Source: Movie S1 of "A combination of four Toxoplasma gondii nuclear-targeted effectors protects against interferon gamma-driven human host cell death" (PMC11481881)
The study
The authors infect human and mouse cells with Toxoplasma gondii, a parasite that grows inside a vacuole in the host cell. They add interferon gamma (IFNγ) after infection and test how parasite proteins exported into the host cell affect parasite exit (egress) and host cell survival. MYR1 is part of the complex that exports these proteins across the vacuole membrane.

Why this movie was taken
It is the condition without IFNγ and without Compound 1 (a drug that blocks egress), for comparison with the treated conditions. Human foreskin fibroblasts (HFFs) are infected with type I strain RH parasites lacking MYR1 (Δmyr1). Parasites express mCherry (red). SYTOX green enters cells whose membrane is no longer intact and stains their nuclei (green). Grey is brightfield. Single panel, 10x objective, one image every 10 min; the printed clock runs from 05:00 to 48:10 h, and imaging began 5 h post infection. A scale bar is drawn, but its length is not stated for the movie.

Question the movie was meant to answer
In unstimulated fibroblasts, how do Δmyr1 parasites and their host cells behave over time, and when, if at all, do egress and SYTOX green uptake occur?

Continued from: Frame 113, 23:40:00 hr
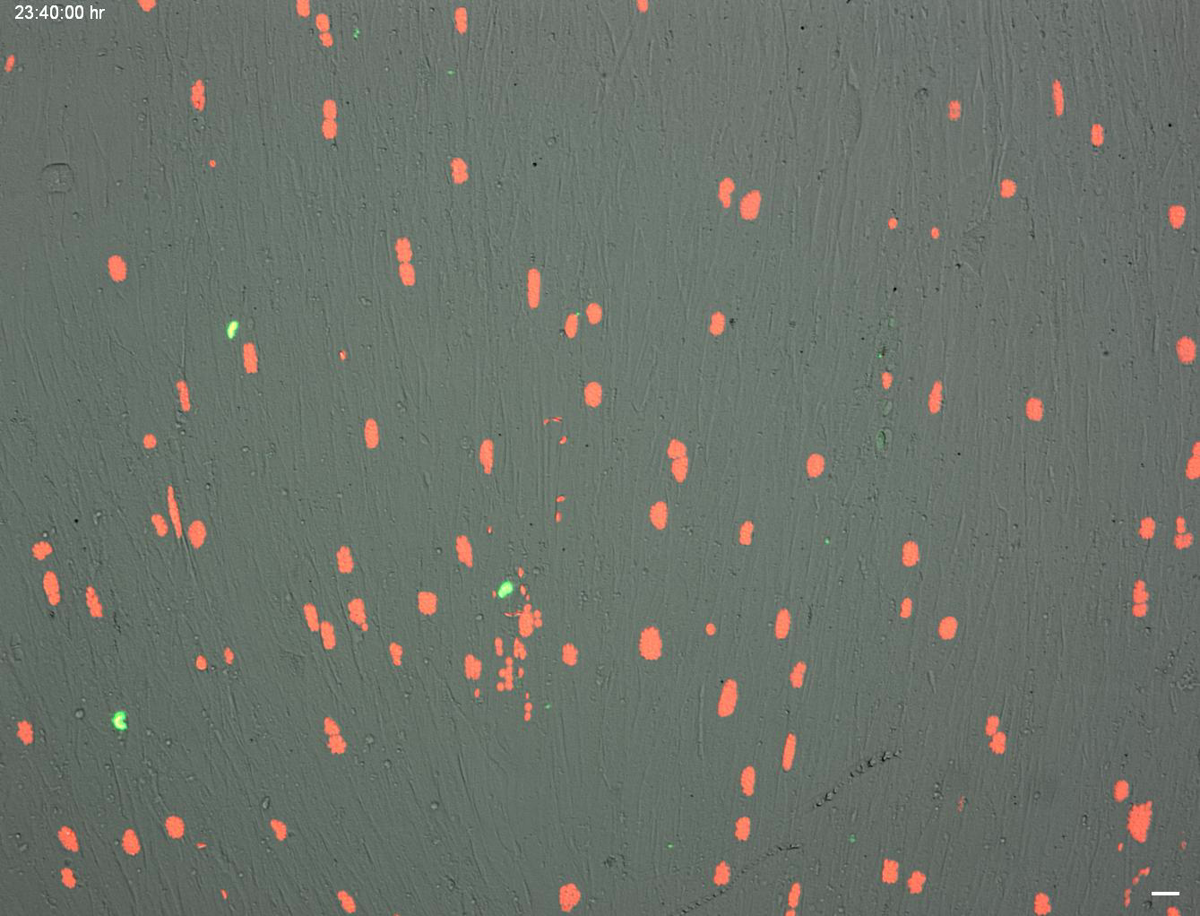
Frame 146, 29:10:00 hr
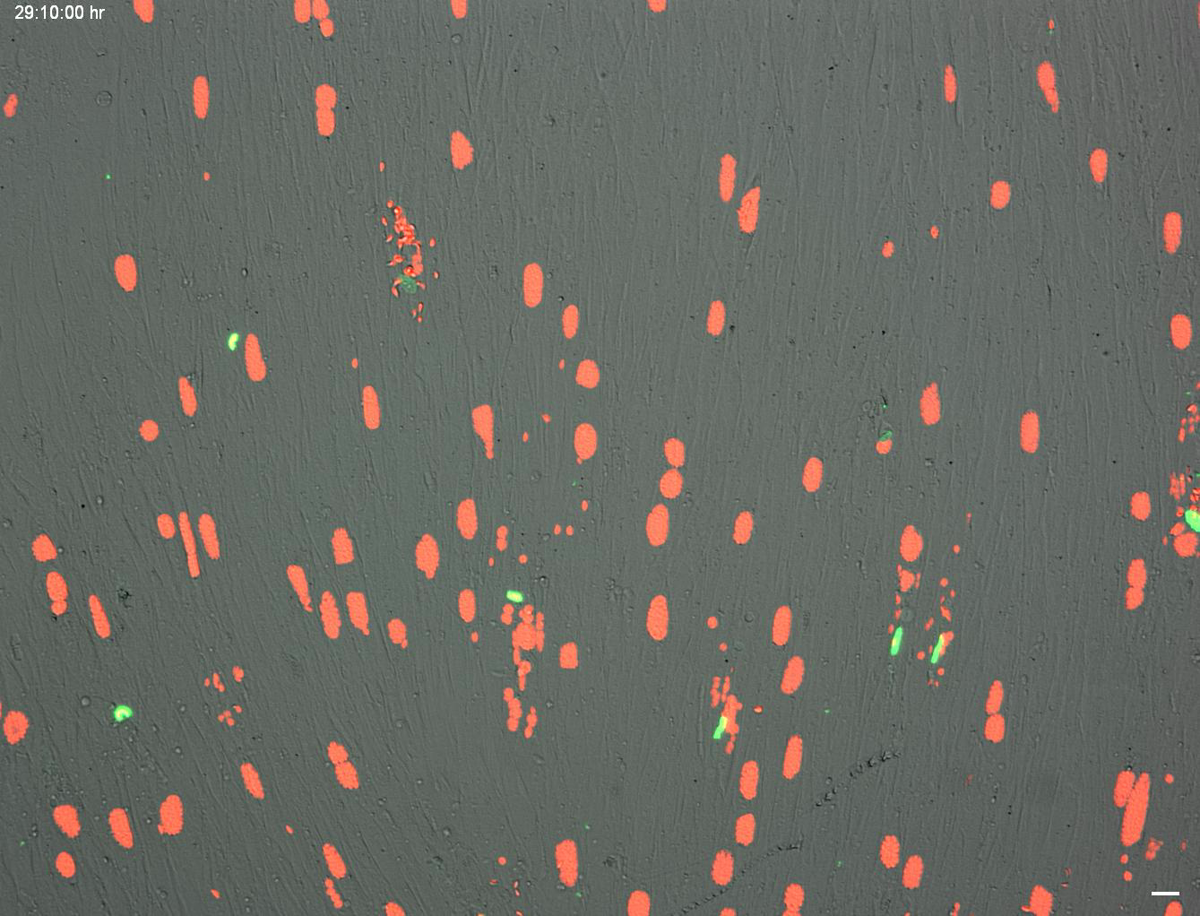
Egress has gone from an isolated event to scattered, unsynchronised ones, as Δmyr1 parasites finish growing in different fibroblasts. A small vacuole to the lower left opens first, loosening at 24:40 and separating by 25:10, with no stained nucleus there, so its host may have survived or detached; the small vacuole beside it stays packed. Vacuoles farther right then break up by 25:30, 26:30 and 27:20, followed by a group at the right edge at 28:40 and a pair to the upper left at 29:10.

The order is now clearer. At 26:30 and 27:20 parasites scatter before any nucleus stains, and SYTOX marks one ten minutes later; at 25:30 and 29:10 the nucleus is only just detectable among freshly dispersed parasites. Exit and membrane rupture thus fall within minutes of each other. This favours exit rupturing the host, although a leak too small to stain DNA could come earlier. One case differs: to the right of centre a faintly stained, shrunken nucleus lies against a small closed vacuole for hours, so some permeable cells are not products of egress.

Around the first lysed cell, released parasites settle and plump into lobed foci, strong support for reinvasion and renewed division without MYR1. Most other vacuoles keep enlarging inside dye-excluding hosts.

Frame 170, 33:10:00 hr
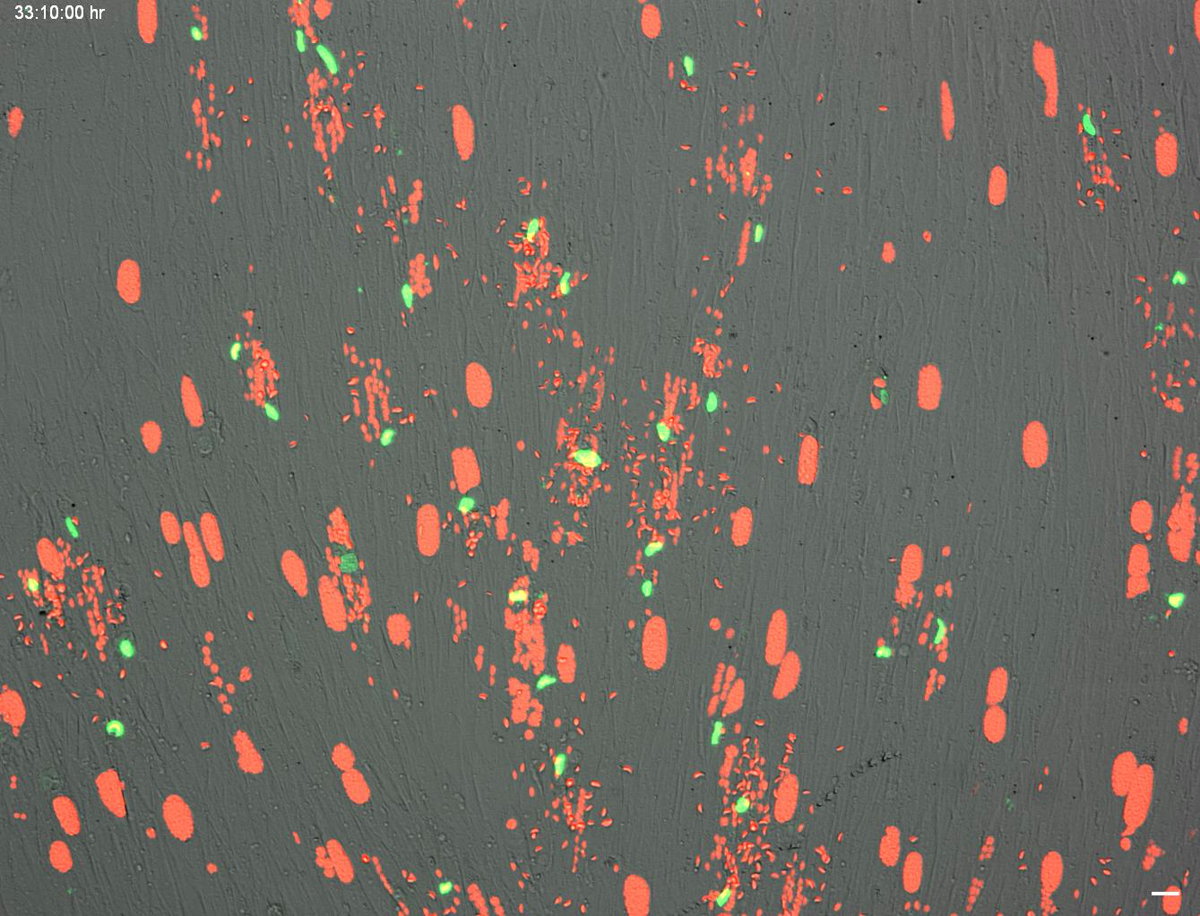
The Δmyr1 parasites now leave many fibroblasts in a broad wave, as vacuoles founded at about the same time mature together. Only a few vacuoles open by 30:30; from about 30:40 breakups become frequent, and SYTOX-positive nuclei rise from about seven at 29:10 to about thirty-five by 33:10. Other work links such spontaneous egress to phosphatidic acid that builds up in the vacuole after some five or six divisions and helps activate secretion and motility (PMC6532924). Yet similarly large vacuoles stay closed right beside lysed cells, so size or a dying neighbour alone does not decide timing.

Two events complicate the exit-first order. In mid-field at 31:40 one vacuole is rounded but still compact beside a faintly SYTOX-stained nucleus, while parasites already scatter below; by 32:10 it too has dispersed. One vacuole's exit may have ruptured a shared host and prompted the second to leave. Near the left edge a fibroblast draws in around two packed vacuoles from about 31:10, its nucleus stains faintly at 31:50 while they are still packed, and they have scattered by 32:10. There the host contracts, then leaks, then loses its parasites.

Parasites from earlier bursts now form plumper files along the fibroblasts, probably after reinvading. Many hosts still exclude the dye.

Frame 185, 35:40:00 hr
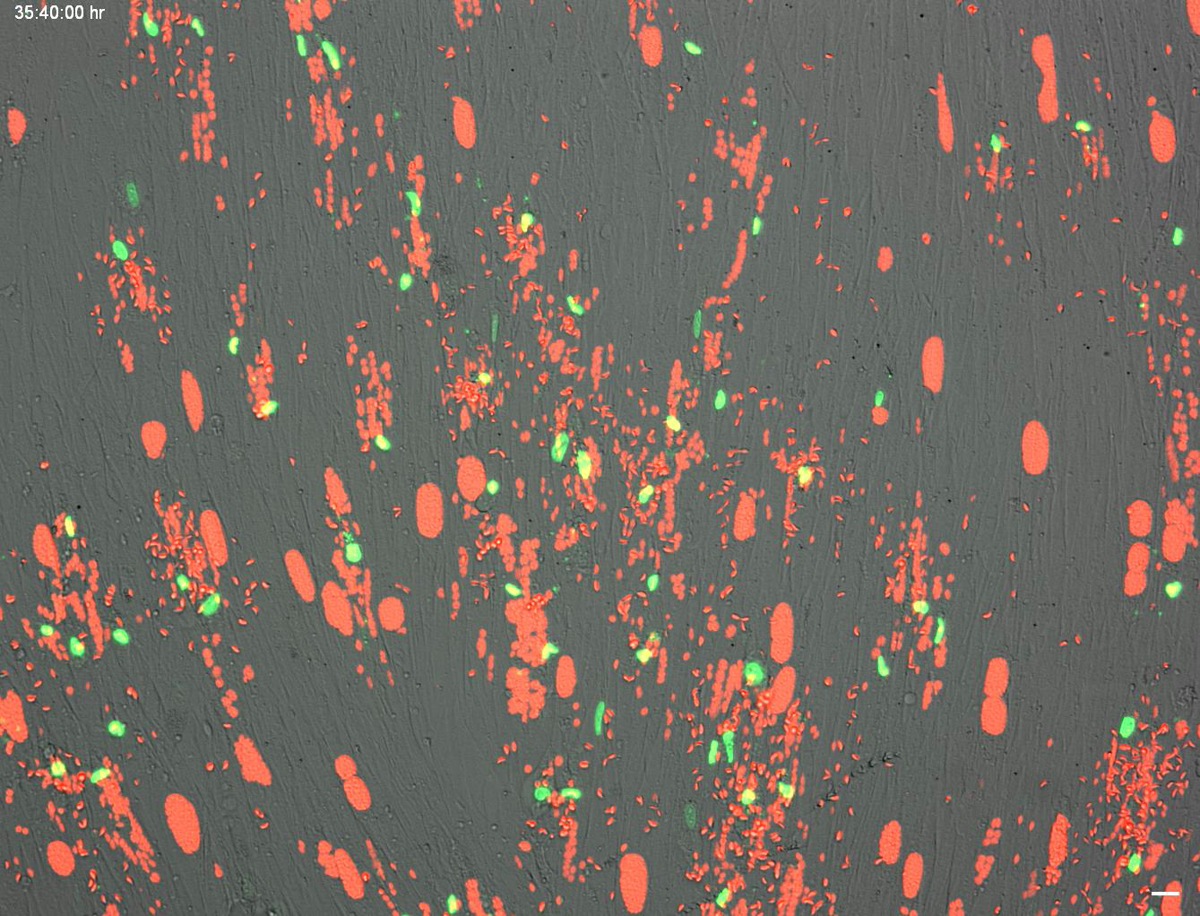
The egress wave continues, and some fibroblasts again fail visibly before they release their parasites. Right of mid-field, a host cell contracts around its still-compact vacuole from 33:30. Its nucleus is unstained at 34:00 and faintly SYTOX-positive at 34:10, with the parasites still packed; they have dispersed around it by 34:20. In this host contraction came first, then leakage, then exit. A second, up and left of centre, rounds by 34:50 without clear nuclear staining and opens at 35:30 beside a nucleus that is stained by then. Host distress therefore begins while the membrane still excludes the dye; early vacuole rupture or parasite motility could be the cause. This qualifies my exit-first account. Other vacuoles open within 30 minutes without visible rounding.

SYTOX-positive nuclei rise to about sixty. A few lie away from any large vacuole; one long nucleus below centre brightens slowly over two hours, suggesting gradual permeabilisation of a bystander or recently invaded fibroblast rather than lysis by egress.

Meanwhile, descendants of earlier bursts enlarge into lobed files, consistent with a second growth cycle, and many first-round vacuoles remain closed.

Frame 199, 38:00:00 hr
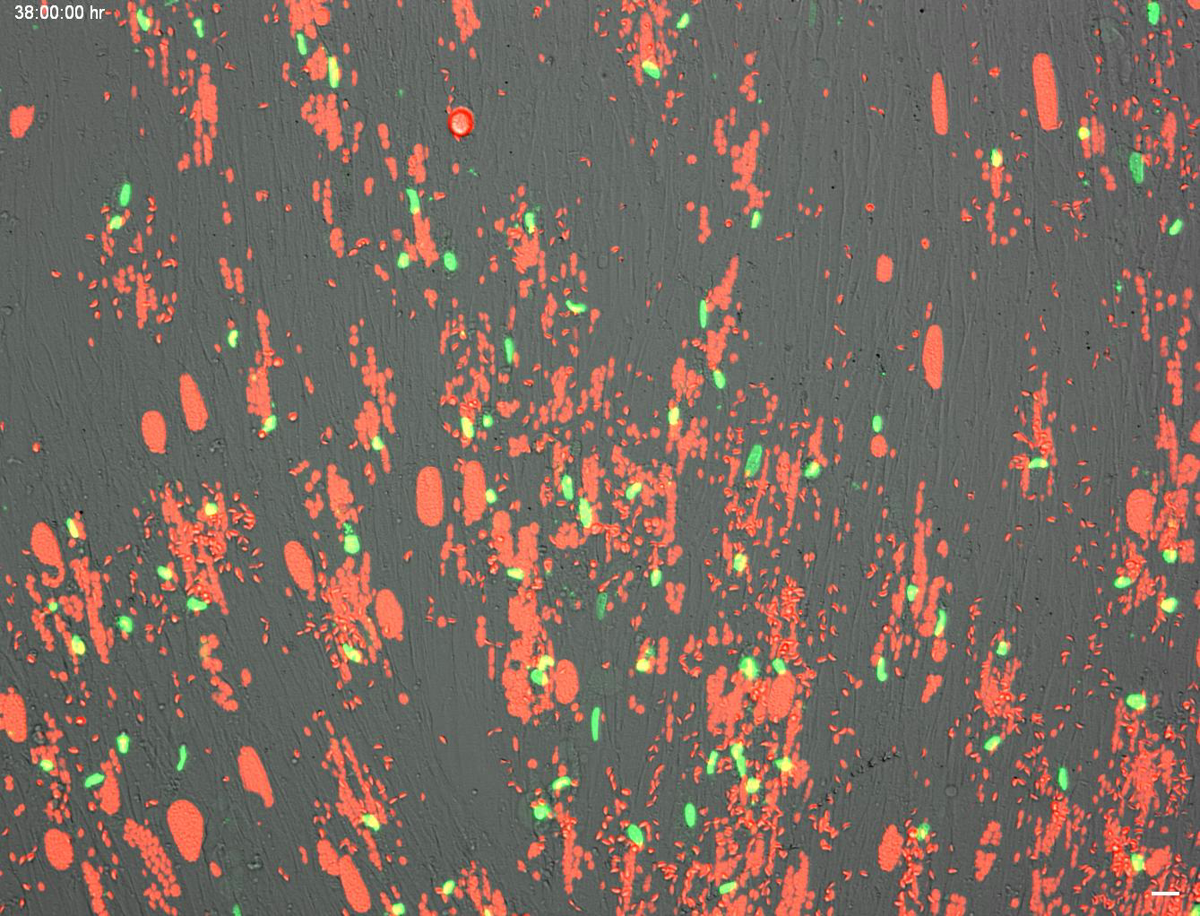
The Δmyr1 egress wave is clearing many of the remaining first-round vacuoles, and both routes to host death recur. Right of centre, a large vacuole loosens into a knobbly cluster at 36:50 with no stained nucleus; by 37:00 its parasites have spread and SYTOX marks one. In a bilobed pair in the lower left, single parasites become distinct in the upper lobe at 37:10 while the host still excludes the dye; both lobes have scattered by 37:30, together with a stained nucleus. These favour parasite activity rupturing the host. By contrast, an upper fibroblast draws in at 37:50 and has balled up tightly around its parasites by 38:00 while still excluding SYTOX, so its collapse precedes membrane failure; early motility or vacuole rupture inside could drive it.

One member of a neighbouring group disperses by 37:40 while the vacuole beside it stays closed, so timing remains local. SYTOX-positive nuclei rise to between eighty and ninety. Some, including one above a freshly opened vacuole, brighten gradually over about an hour, suggesting slow leakage. Earlier escapees keep filling out lobed files, so reinfection proceeds without MYR1.

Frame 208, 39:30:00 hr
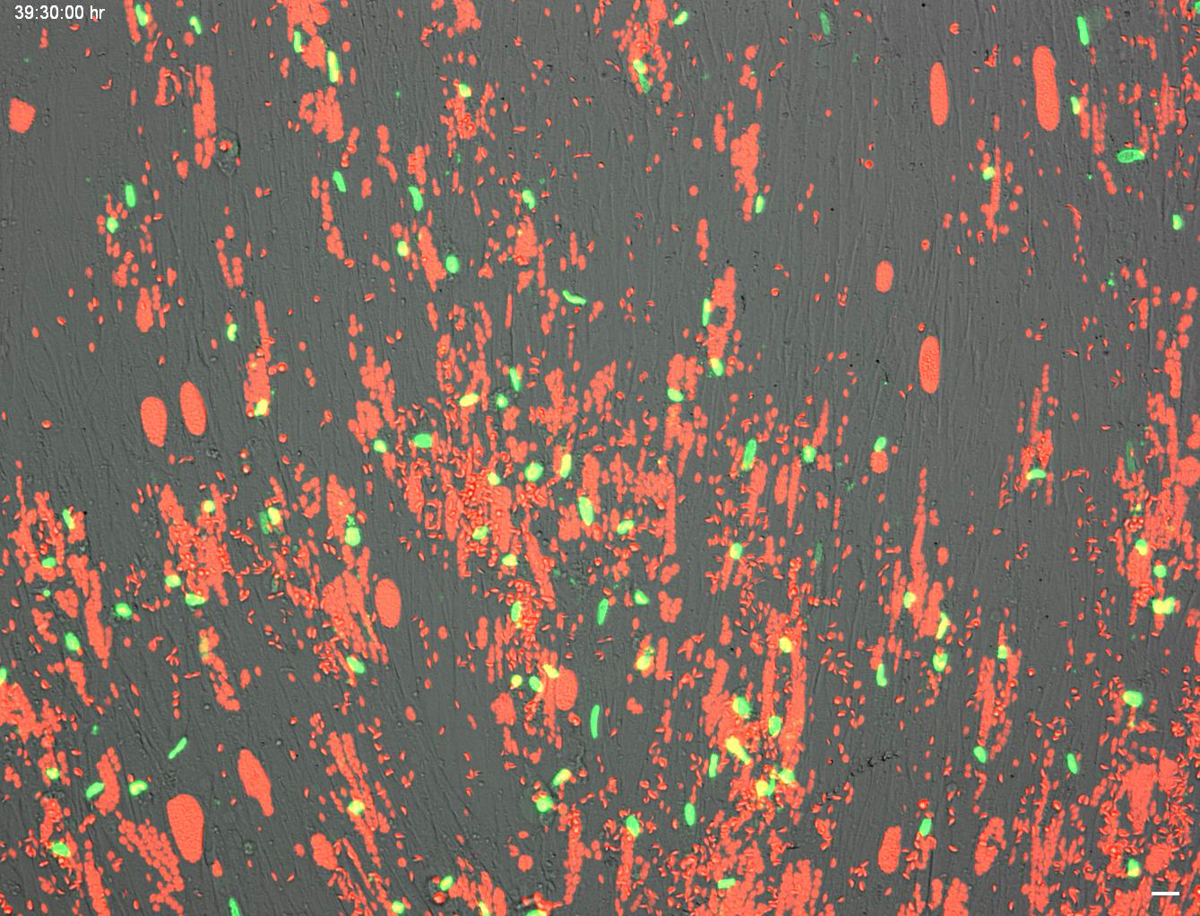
Egress now moves quickly through a dense mid-field neighbourhood. The upper part of a column of packed Δmyr1 vacuoles loosens by 39:00, with a newly SYTOX-positive nucleus close by. The lower column has scattered by 39:10 and the left member of the adjacent large pair by 39:20, each with a stained nucleus nearby, and the right member follows by 39:30. Shared hosts or signals from lysed cells, such as lost potassium balance in a damaged host, could link these exits. Similar age is an equally good explanation, because a large vacuole beside the lower column stays closed.

The upper fibroblast that had balled up has released its parasites by 38:10, with its nucleus just becoming stained, so host collapse there lasted only about twenty minutes before exit. In the left half, one vacuole that was smooth at 38:10 has dispersed by 38:20 beside a nucleus that is already brightly stained. Exit and membrane failure there fall within ten minutes, so the order cannot be told. Several large vacuoles, including two at upper right, remain closed in dye-excluding hosts, so the wave is still incomplete.

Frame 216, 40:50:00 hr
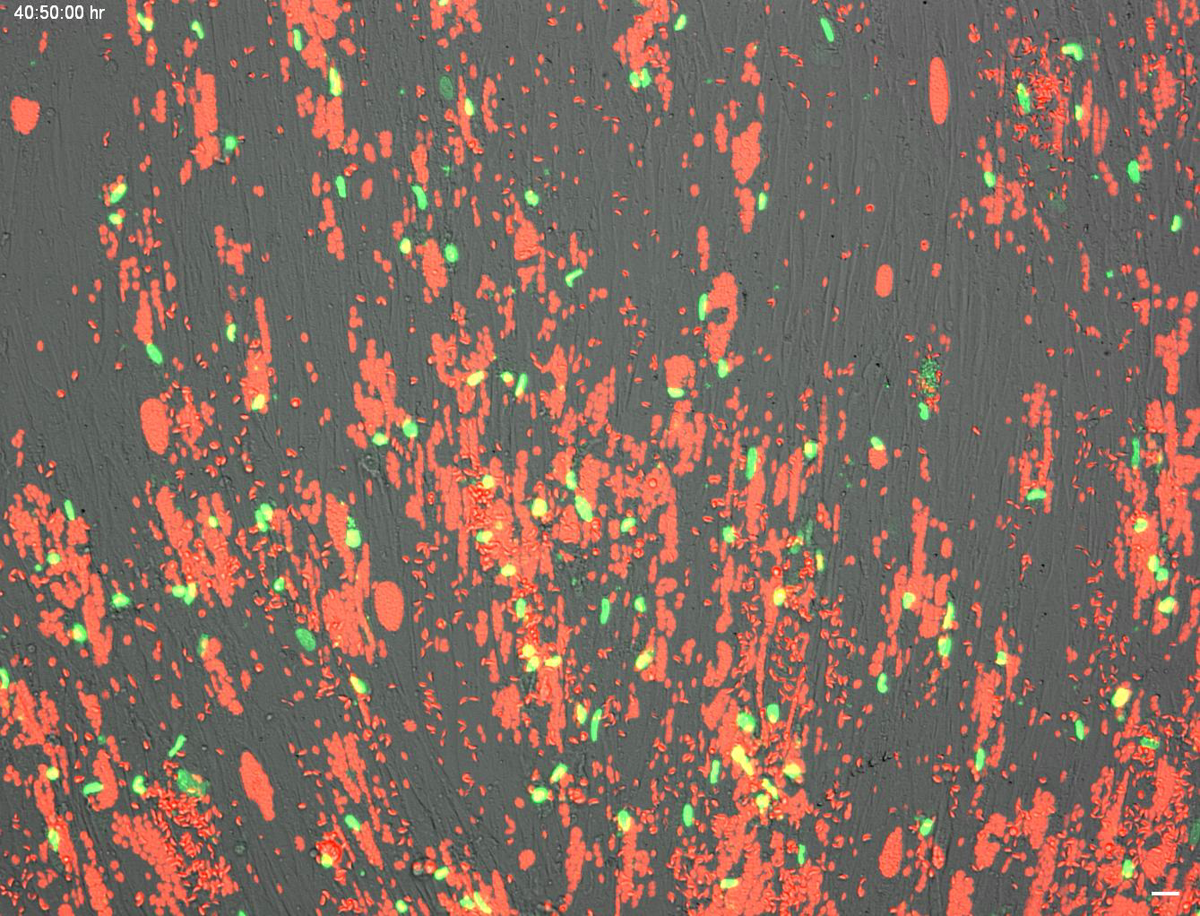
Most exits still release intact Δmyr1 parasites, but one large vacuole right of mid-field ends differently, in parasite death. It shortens by 40:10 and turns granular. At 40:20 smooth mCherry fills a long spindle around it, tapering like a fibroblast, with no host-nucleus SYTOX yet. The mCherry has most likely leaked from broken parasites through a ruptured vacuole into the host's cytoplasm, which was still sealed enough to hold it. By 40:30 that mCherry is gone, many parasites have become SYTOX-positive specks, the host nucleus below has begun to stain, and a few mCherry-positive parasites remain around them. The parasites therefore probably lost their own membrane integrity before the host lost its. The trigger is unseen; IFNγ-driven attack is unlikely without added cytokine.

The large mid-field vacuole beside the lower column scatters by 39:40, only ten minutes after its neighbours, so its earlier closure was weak evidence against linked egress. Yet one member of the left-hand pair opens by 39:50 while its partner stays closed through 40:50. Large vacuoles at upper right and lower left have dispersed by 40:30 and 40:40.

A few faint nuclei appear away from large vacuoles, again suggesting slow leakage in other fibroblasts. Several closed vacuoles remain.

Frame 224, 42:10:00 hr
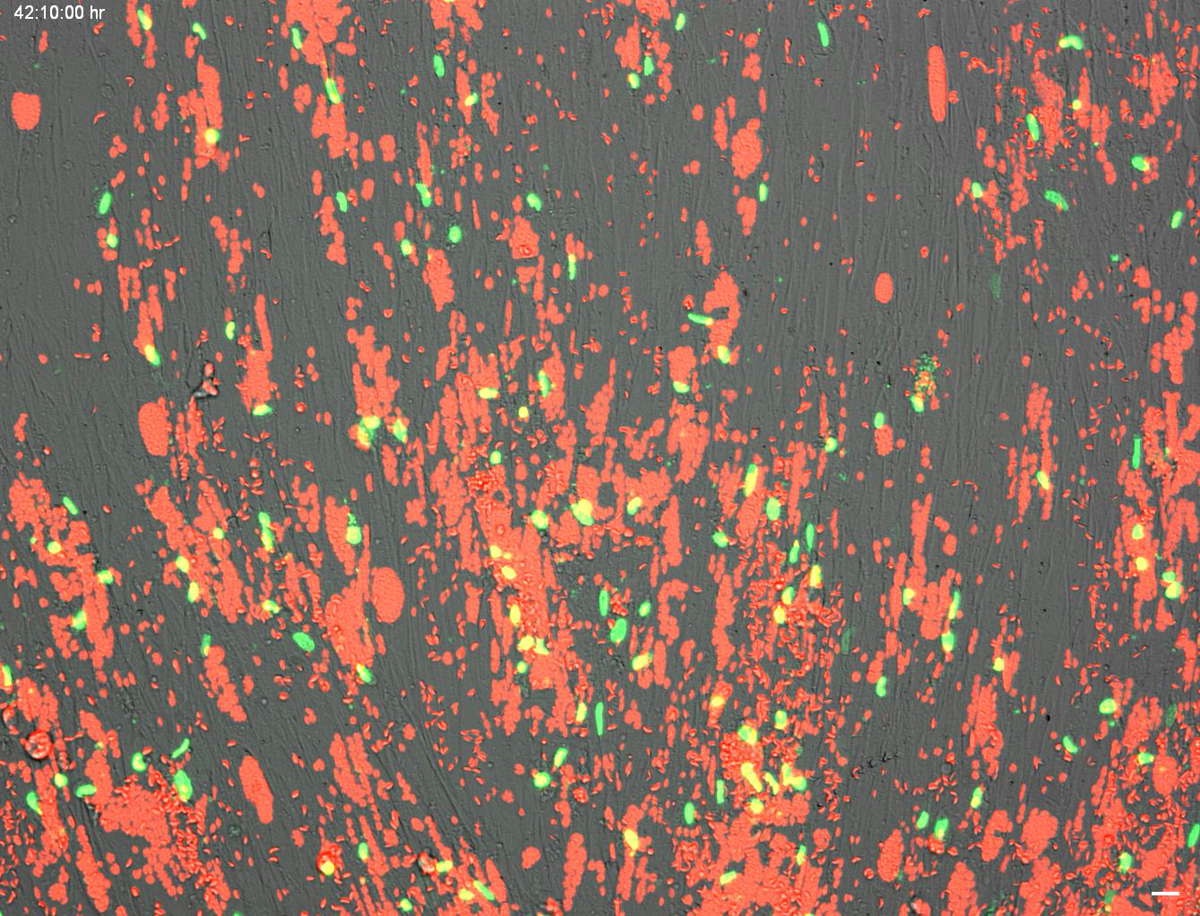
The first-round egress wave has slackened, and fibroblast damage now centres on cells around the earlier bursts. The large smooth vacuoles still closed at 40:50, including the surviving member of the left-hand pair and another between it and mid-field, remain closed in dye-excluding hosts, so these Δmyr1 parasites lag well behind vacuoles of similar size.

Parasites scattered at upper right and lower left settle and pack into lobed files, consistent with reinvasion. Several nuclei near such parasites take up SYTOX gradually: one in mid-field is faint at 41:40 and clear by 42:10, and one at upper right brightens after 41:20. Neither accompanies a large vacuole opening, so wounding by repeated invasion or renewed egress from small vacuoles is possible.

By 41:40 a fibroblast beside the surviving left-hand vacuole contracts around its parasites, and another at the left edge has rounded by 42:00; neither clearly stains, again placing collapse before membrane failure.

Among the SYTOX specks left by the dying parasites, more mCherry now shows. Some parasites were still mCherry-positive there at 40:30, so these are probably survivors, perhaps joined by newcomers.

